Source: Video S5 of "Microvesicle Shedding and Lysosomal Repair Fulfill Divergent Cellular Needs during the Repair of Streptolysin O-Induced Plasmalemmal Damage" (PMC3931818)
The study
The authors expose cultured human cells to streptolysin O (SLO), a bacterial toxin that forms pores in the plasma membrane, and compare ways in which cells might deal with the damage, including microvesicle shedding and lysosome-dependent repair.

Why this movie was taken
It belongs to a set looking at thin cell extensions, which are usually free of lysosomes. SH-SY5Y human neuroblastoma cells transiently express annexin A1-YFP (yellow) and are challenged with SLO in buffer containing 2.5 mM calcium. Annexin A1 is a cytoplasmic protein that binds plasma membrane phospholipids when intracellular calcium is high, so its location serves as a readout of calcium entry through a permeabilized membrane. The view is a single panel from a laser scanning confocal microscope (63x oil lens); the cell of interest has a long, thin neurite. The time-lapse spans 124 s; no clock or scale bar is visible in the supplied frames.

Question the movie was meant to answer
Does the distribution of annexin A1-YFP change in the neurite and cell body during SLO exposure, and if so where, when and for how long?

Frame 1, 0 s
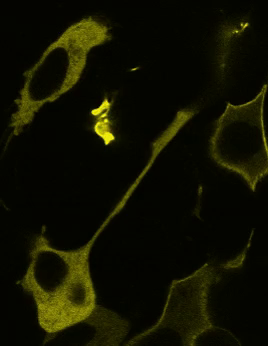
These SH-SY5Y cells carry annexin A1-YFP as a soluble calcium sensor. At resting calcium, a membrane keeps the external 2.5 mM calcium out and annexin A1 stays in the cytosol. If SLO pores let calcium in, annexin A1 should bind phospholipid on the inner face of the plasma membrane, and it can return to the cytosol once the leak is stopped and pumps lower calcium. The movie tests this in a neurite, where a small volume enclosed by a large membrane area should make calcium rise quickly, and where lysosomes are usually scarce.

The cell with the long neurite is still at low calcium: annexin A1 fills the soma and runs evenly through the thin shaft into its wider distal part, with no rim at the membrane. The nucleus excludes it, probably because the roughly 65 kDa fusion passes nuclear pores poorly. The neighbour beyond the stray bright fragments is similarly cytosolic.

The population is not uniform, however. Two other cells already show annexin A1 along their edges, suggesting that calcium has entered them, probably through SLO pores. The one beside the far neurite has a depleted cytoplasm, while the one nearer the soma still holds evenly spread label between its bright edges, so its response may be less complete. The intensely labelled fragments are probably remnants of a dead or heavily damaged cell, with annexin A1 fixed on their membranes.

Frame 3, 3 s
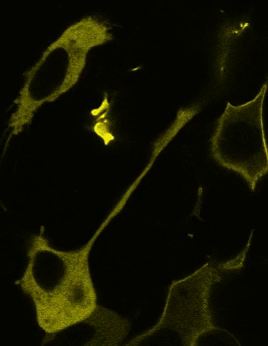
The neurite and its soma are still holding calcium below the level annexin A1 needs to bind membrane. The protein remains spread through the cytosol from the cell body to the wider distal part, with no rim and no local depletion. The distal part looks softer at its margins, but the other cells soften slightly too, so a small focus shift explains this better than annexin A1 moving.

The two cells that began with annexin A1 at their edges keep it there, so their calcium has probably stayed raised over these 3 s. That short hold cannot separate an open leak from slow recovery after one has been sealed. Since the neurite is in the same bath and still unaffected, permeabilization is probably not synchronous: each cell responds when enough SLO has assembled into pores on its own membrane. This interval therefore serves as the neurite's baseline.

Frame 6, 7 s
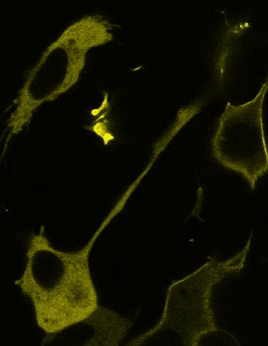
The neurite-bearing cell has still not crossed annexin A1's calcium threshold. The protein remains cytosolic through the soma, shaft and wider distal part, with no rim or depletion, so at 7 s there is no sign of a leak large enough to move it. Calcium could be rising below that threshold without showing here.

The two cells with annexin A1 at their edges still hold it there, so their calcium has probably stayed high for at least 7 s. In the one nearer the soma the cytoplasm begins to dim while its edges stay bright, so more annexin A1 is probably moving onto its membrane and its response is still deepening.

A faint continuation beyond the wider distal part is now easier to see, leading toward the dim process farther out. Separate structures, including the dead-cell remnants, change outline at the same time, so a focus shift probably explains this better than growth or annexin A1 movement. The neurite may therefore extend beyond the sharply focused section, and calcium could first enter along a stretch that is poorly sampled here.

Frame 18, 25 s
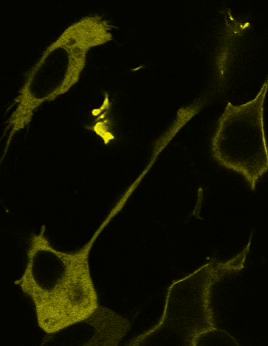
The neurite-bearing cell still keeps calcium below annexin A1's binding threshold at 25 s. The protein stays cytosolic through soma, shaft and wider distal part, with no rim or local depletion, and the cytosolic neighbour is likewise unresponsive. Both have been in the same bath throughout, which supports the idea that each cell leaks on its own schedule.

The responding cell nearest the soma has gone further. Its cytoplasm loses roughly half its label by about 16 s and then stays level to 25 s, while annexin A1 remains along its edges, so calcium has probably drawn most of the available soluble protein onto the membrane and is holding it there. That favours a continuing leak over recovery in this cell, since recovery should refill the cytosol. Loss of some protein through SLO pores could contribute; bleaching is less likely, because the unresponsive cells do not dim comparably. The other responding cell simply holds its membrane-bound annexin A1.

Near the far process, intensely labelled threads shift and change length from moment to moment, probably loose, annexin-coated membrane moving in the medium.

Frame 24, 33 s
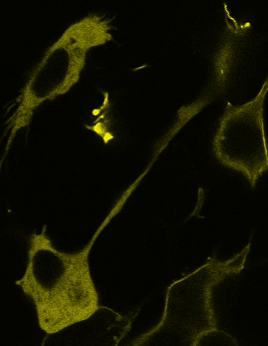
A third cell has now been permeabilized: the dim cell touching the neurite-bearing soma, not singled out in earlier notes, crosses annexin A1's calcium threshold between 25 and 29 s. Its evenly labelled cytoplasm loses most of its label while a thin rim and small spots appear along its margin, and it empties further by 33 s. Calcium has probably flooded in through SLO pores and driven soluble annexin A1 onto the membrane within a few seconds; new images come only about every 4 s, so the start cannot be timed more closely. Leakage through pores alone would dim the cytosol without creating a rim. The spots may be membrane folds or forming blebs.

The adjoining soma and its neurite keep annexin A1 cytosolic, so contact did not carry the calcium rise across; this is direct evidence that each cell responds on its own schedule. The far neurite stretch becomes clearer without a rim, while edges elsewhere soften, so focus explains it better than calcium entry. The two earlier responders have not recovered.

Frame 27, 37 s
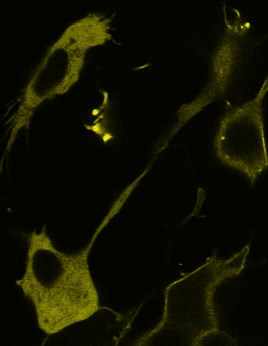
The neurite-bearing cell still keeps its calcium below annexin A1's binding threshold at 37 s. The protein remains cytosolic in the soma and along the neurite, with no rim. Between 33 and 37 s the far stretch fills in and joins the wider distal part, supporting the earlier suggestion that one long process continues beyond the sharply focused section.

At the same moment the shaft just before the wider part dims and looks ragged. Local annexin A1 depletion there would be an early sign of calcium entry, but no paired membrane lines replace the lost protein; only a short, faint edge stands out where the wider part begins. Fine protrusions on the cytosolic neighbour and spots on the rim of the responding cell beside the far neurite also appear in this step, so a focal shift is the likelier cause.

All three responders keep annexin A1 on their membranes with depleted cytoplasm. Calcium has therefore probably not been cleared in any of them, including the cell touching the soma, about 8 s after its response.

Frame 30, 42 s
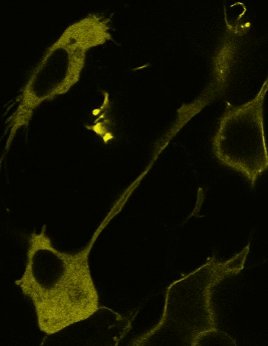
Calcium has now crossed annexin A1's binding threshold in the neurite, but not in its soma. Between 37 and 42 s the shaft changes from evenly filled to two thin lines flanking a dimmer core, clearest in its swollen proximal stretch, as annexin A1 leaves the cytosol for the membrane. The soma stays filled, with no rim. Focus also shifts here, but the shaft was solid in earlier frames both more and less sharply focused, so focus alone does not explain the hollowing. The distal part remains largely cytosolic, apart from a short labelled edge where it begins.

SLO pores have probably opened in the shaft itself. Its small volume per membrane area would let a modest influx raise calcium quickly, while buffering and pumps probably keep the rise from reaching the soma.

The ragged stretch seen at 37 s is continuous again, supporting a focal cause there. The three earlier responders have not recovered, and the cytosolic neighbour remains unresponsive.

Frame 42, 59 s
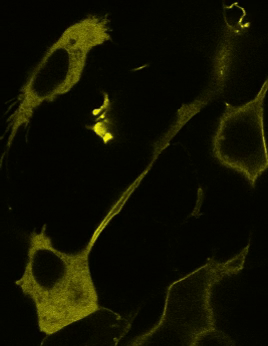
Calcium now stays high along the neurite shaft, and the annexin A1 response has spread to the shaft's base while the soma remains below threshold. At 42 s the stretch next to the soma was still nearly filled. By 46 s it splits into two membrane lines, which brighten through about 55 s and persist at 59 s. This confirms the calcium entry inferred at 42 s, since a focus shift would not give such a sustained, progressive change.

The membrane signal is strongest nearest the soma, where the shaft now holds roughly 2.5 times as much label as before the response. Soluble annexin A1 is therefore probably diffusing in from the soma and being trapped on calcium-exposed membrane, so the soma acts as a reservoir. More pores near the base could also contribute.

The response ends sharply at the neck: the soma keeps its cytosolic label without a rim, probably because its larger volume, buffers and pumps dilute and remove incoming calcium. The wider distal part also remains largely filled, apart from the short labelled edge at its start. The shaft shows no recovery yet, nor do the three earlier responders.

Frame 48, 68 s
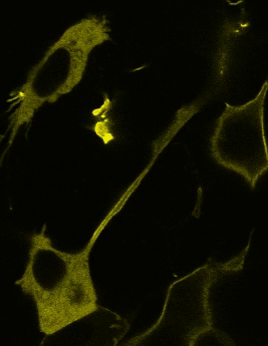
Calcium has now probably entered the previously unresponsive neighbour, but only at one small site. Between 59 and 63 s, annexin A1 condenses into a bright spot at the base of a cluster of fine protrusions beside the nucleus, and several of those protrusions brighten with it. The signal persists to 68 s while the rest of the cell stays cytosolic, without a rim. SLO pores probably opened in this patch, where the protrusions combine little volume with much membrane; diffusion and pumping in the cell body would keep calcium high only nearby. A drifting labelled fragment is less likely, since the protrusions brighten too. As in the neurite, thin extensions respond while the soma stays below threshold.

The neurite shaft keeps its two membrane lines to 68 s, but by then they contrast less with the core. This could be the first return of annexin A1 to the cytosol, though a focus shift in the same step leaves recovery unproven. The soma remains cytosolic. The cell touching the soma is at most slightly fuller than at its emptiest, and the other two early responders have not recovered.

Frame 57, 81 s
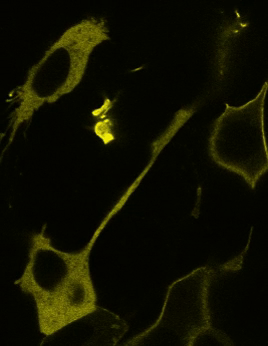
The neurite shaft is recovering: annexin A1 leaves the membrane and returns to the cytosol, so calcium has fallen below its binding threshold. The two membrane lines are faint by 72 s, the core between them has filled by about 76 s, and by 81 s the shaft is almost evenly labelled. The response thus lasted about 35 s. Focus holds steady from 68 to 76 s and responders nearby keep their rims, so focus does not explain this, and the slight fading at 68 s was probably its start. The refilled shaft is brighter than before it responded, as expected if annexin A1 drawn from the soma is released there. Influx has probably dropped enough for pumps and diffusion into the soma to clear calcium. This fits repair within the neurite, but the mechanism is not visible, and no shedding can be seen along the shaft.

The neighbour's patch also retreats: the bright spot at the protrusion base fades by about 76 s, while outer parts of the protrusions stay labelled, a rounded tip among them. Calcium is probably now confined there, though separation from the cell is unproven.

The soma never crossed threshold. The cell touching it is slowly refilling and has regained roughly a quarter of its lost cytosolic label, a hint of recovery; the other two early responders have not recovered.

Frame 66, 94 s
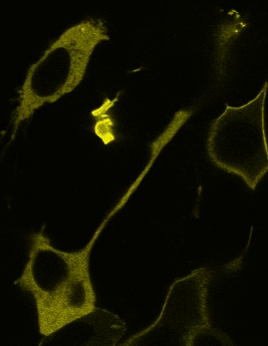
The neurite has stayed recovered: annexin A1 fills the shaft from soma to distal part, and no membrane lines return through 94 s. Calcium has therefore remained below its binding threshold for roughly another 13 s, which points to a lasting drop in influx rather than a brief dip. Pumps may be balancing a small residual leak, so complete pore removal is not proven. The soma remains cytosolic, so the whole detectable response began and ended in the neurite.

The neighbour's protrusions also lose their labelled spots. The rounded tip, still bright at 81 s, has faded by 85 s, before the focus shift at 94 s. Annexin A1 was probably released as calcium fell there, although detachment or movement of the tip out of the section would look the same. The cell body has no rim, but at 94 s a new bright spot appears near its opposite, ruffled end. This may be a membrane fold beginning to bind annexin A1, though the focus shift could also bring one into the section.

The cell touching the soma has regained nearly half its lost cytosolic label through a steady rise since about 60 s, so recovery is probable and not just a focus effect at 94 s. The other two early responders keep labelled edges and depleted cytoplasm.

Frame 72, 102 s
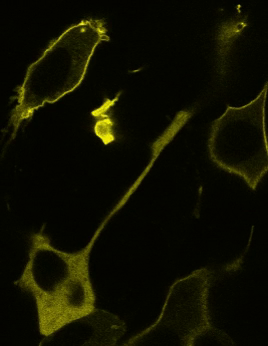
Calcium has now overwhelmed the cytosolic neighbour: between 98 and 102 s its cytoplasm loses about two thirds of its annexin A1 and a continuous bright rim forms around the cell. A rim all round the cell within about 4 s means calcium passed the binding threshold throughout the cell body. Soluble annexin A1 could plausibly diffuse a few micrometres to the membrane in that time.

The trigger is probably new or larger SLO leaks that outran its pumps. At 98 s, while the rest of the body is still filled, the cytoplasm at the tapered end has already dimmed by about a fifth and annexin A1 edges the margin there. This suggests that calcium rose at that end first, although a focus shift coincides. The spot near the opposite end also brightens by 98 s, so a second early site is possible. Recovery from the local episode in its protrusions did not protect the cell from this later global one.

The recovered neurite and its soma stay cytosolic, so the neurite has held calcium below threshold for about 25 s while a nearby cell fails. The cell touching the soma continues to refill; the other two early responders keep their rims.

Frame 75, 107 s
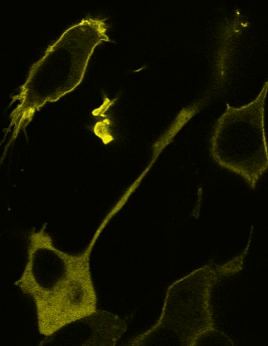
The newly permeabilized neighbour stays above annexin A1's calcium threshold. About 5 s after its global response, the rim still encloses a depleted cytoplasm, so its pumps have not yet caught up with the influx. Its long, thin processes at the tapered end now carry annexin A1, some as paired membrane lines, which suggests that the calcium rise includes these extensions. Their sudden visibility is probably mostly a focal shift, since the dead-cell remnants and the far neurite stretch change in the same step; growth in 5 s is unlikely. The rim is already dimmer and more diffuse on one side, but the upper cytoplasm is no fuller than at 102 s and sloping membrane in the new section could soften the rim, so this is not evidence of recovery.

The neurite and its soma remain evenly cytosolic. The far stretch comes into view again without a clear rim, so recovery holds in what can be seen of the process, now for about 30 s. The cell touching the soma has lost its clear rim and regained more than half its lost cytosolic label, so calcium has probably fallen there. The other two early responders keep their labelled edges.

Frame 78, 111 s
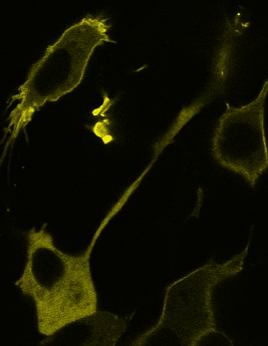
The newly permeabilized neighbour is probably starting to bring its calcium down about 10 s after its global response. Annexin A1 increases in its cytoplasm while the rim weakens, and the nucleus again stands out as a darker space. Out-of-focus membrane should brighten the nuclear area too, so the dark nucleus favours annexin A1 returning to the cytosol. The focus still drifts, however, and softens another responder's rim, so recovery remains provisional. The protrusions at the tapered end keep strong label, perhaps because calcium falls more slowly there or because they hold much membrane in little volume.

The cell touching the soma is dim but fairly even, without a clear rim, and has regained about two thirds of its lost cytosolic label, so it too is recovering, more slowly than the neurite did. The early responder nearest it also begins to refill between its labelled edges, suggesting that its calcium is finally falling. The responder beside the far neurite keeps its rim. The neurite and its soma stay cytosolic, so the neurite's recovery has lasted about 35 s.

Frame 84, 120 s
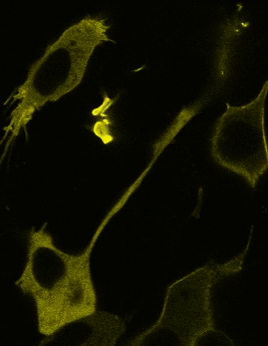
The neighbour is recovering from its global calcium rise, confirming what was provisional at 111 s. Annexin A1 leaves its rim progressively, most of the excess going by about 115 s, and by 120 s the cytoplasm has regained about two thirds of its original label around a sharply dark nucleus, with almost no rim. The rim of the responder beside the far neurite stays and even sharpens, so defocus cannot explain the loss. Binding took no more than about 4 s but release nearly 20 s, probably because release waits for the leak to shrink and for pumps to lower calcium. The refilling cytoplasm also argues against heavy loss of annexin A1 through pores. The protrusions at the tapered end dim but stay labelled, so they may be clearing last.

The cell touching the soma remains even, without a clear rim, and has regained about four fifths of its lost label, which strengthens the case for its recovery. The early responder nearest it is also refilling, though its edges stay labelled. Only the responder beside the far neurite shows no recovery after 120 s, so outcomes differ within one bath. The neurite and its soma remain cytosolic, more than 40 s after the neurite recovered.

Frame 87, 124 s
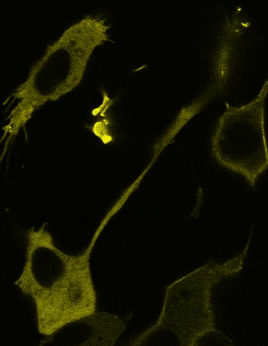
The neighbour holds its recovery to the end: annexin A1 stays cytosolic around the dark nucleus, with no rim returning, so calcium has remained below the binding threshold in the cell body, and the cytoplasm is still refilling. Its tapered end is catching up. The bright patches at the protrusion bases fade into more even label, as expected if calcium is clearing there too. A small cluster farther out, where the thin processes begin, stays bright, perhaps from lingering calcium or folded membrane, though a slight focus shift contributes.

The neurite and its soma remain cytosolic, and the far stretch, now better focused, shows no clear rim. The neurite's response therefore lasted about 35 s and has not recurred for nearly 50 s. That fits local repair without soma involvement, but cannot identify the mechanism.

The responder beside the far neurite keeps its rim and depleted cytoplasm. The other early responder has refilled to near its level at 0 s while its edges weaken but stay labelled, so it has recovered in part. Together with the refilled cell touching the soma, this leaves only one of the three early responders without signs of recovery.

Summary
Annexin A1 reports calcium entry: it is cytosolic at rest, binds the plasma membrane when calcium passes its threshold, and returns when calcium falls. Each cell did this on its own schedule, probably as enough SLO assembled into pores on its membrane. New images come only about every 4 s, which limits the timing. Two cells already had labelled edges at 0 s, and the cell touching the neurite-bearing soma responded at 25–29 s. The neurite shaft responded at 37–42 s. Its base followed by 46 s, and annexin A1 stayed on the shaft membrane until about 72 s, returning to the cytosol by about 76 s. The soma never visibly responded. The neighbour had a local episode in its protrusions (from 59–63 s until about 85 s), then a whole-cell response (98–102 s), led by its tapered end and largely reversed by 120 s. The cell touching the soma refilled slowly from about 60 s, regaining roughly four fifths of its lost label by 124 s. Of the two earliest responders, the one beside the far neurite did not recover, while the other refilled to near its starting level but kept weakened labelled edges. Falling influx plus pumping probably explains recovery, but annexin A1 release shows only that calcium fell, not how pores were removed or sealed.

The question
Yes, in the neurite; no visible change in its soma. Annexin A1 moved to the shaft membrane at 37–42 s, spread to the shaft's base by 46 s, and was back in the cytosol by about 76 s, so the response lasted about 35 s and did not recur by 124 s. The even shaft at 33 s, its paired membrane lines at 59 s, and the filled shaft at 81 and 124 s show this, with the soma cytosolic in each. The movie answers clearly for the shaft and the sampled plane of the soma. It answers only partly for the distal neurite, where focus drifts, and it cannot identify a repair mechanism or exclude subthreshold calcium in the soma.

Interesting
First, the response stops at the neck between neurite and soma (59 s), where the membrane signal is strongest and label rises about 2.5-fold. The soma may dilute and pump out calcium while supplying annexin A1; the shaft stays brighter than before once it refills, which fits such a supply. The boundary is clear; this explanation is moderately likely. Imaging a calcium dye alongside annexin A1, and photobleaching the soma during the response, would test it.

Second, the neighbour's protrusions responded almost 40 s before its cell body, the tapered end lost soluble label just before the whole cell did, and the protrusions cleared last. Thin extensions may be early, slow-clearing calcium compartments, but this is one cell with focus drift, so confidence is low to moderate. Another movie of the study (Video S9) also shows labelled protrusions on a cytosolic SH-SY5Y body, but there they contract and break up. Fast volumetric calcium imaging with a membrane marker would help.

Third, recovery times differ widely: about 20 s in the neighbour, 35 s in the neurite, more than 90 s for near-complete refilling of the cell touching the soma, and over 124 s beside the far neurite. Pore load or repair capacity may differ. The variation is clear, the cause unknown. Labelled SLO and a membrane-impermeant dye, measured per cell, could separate leak size from calcium clearance.

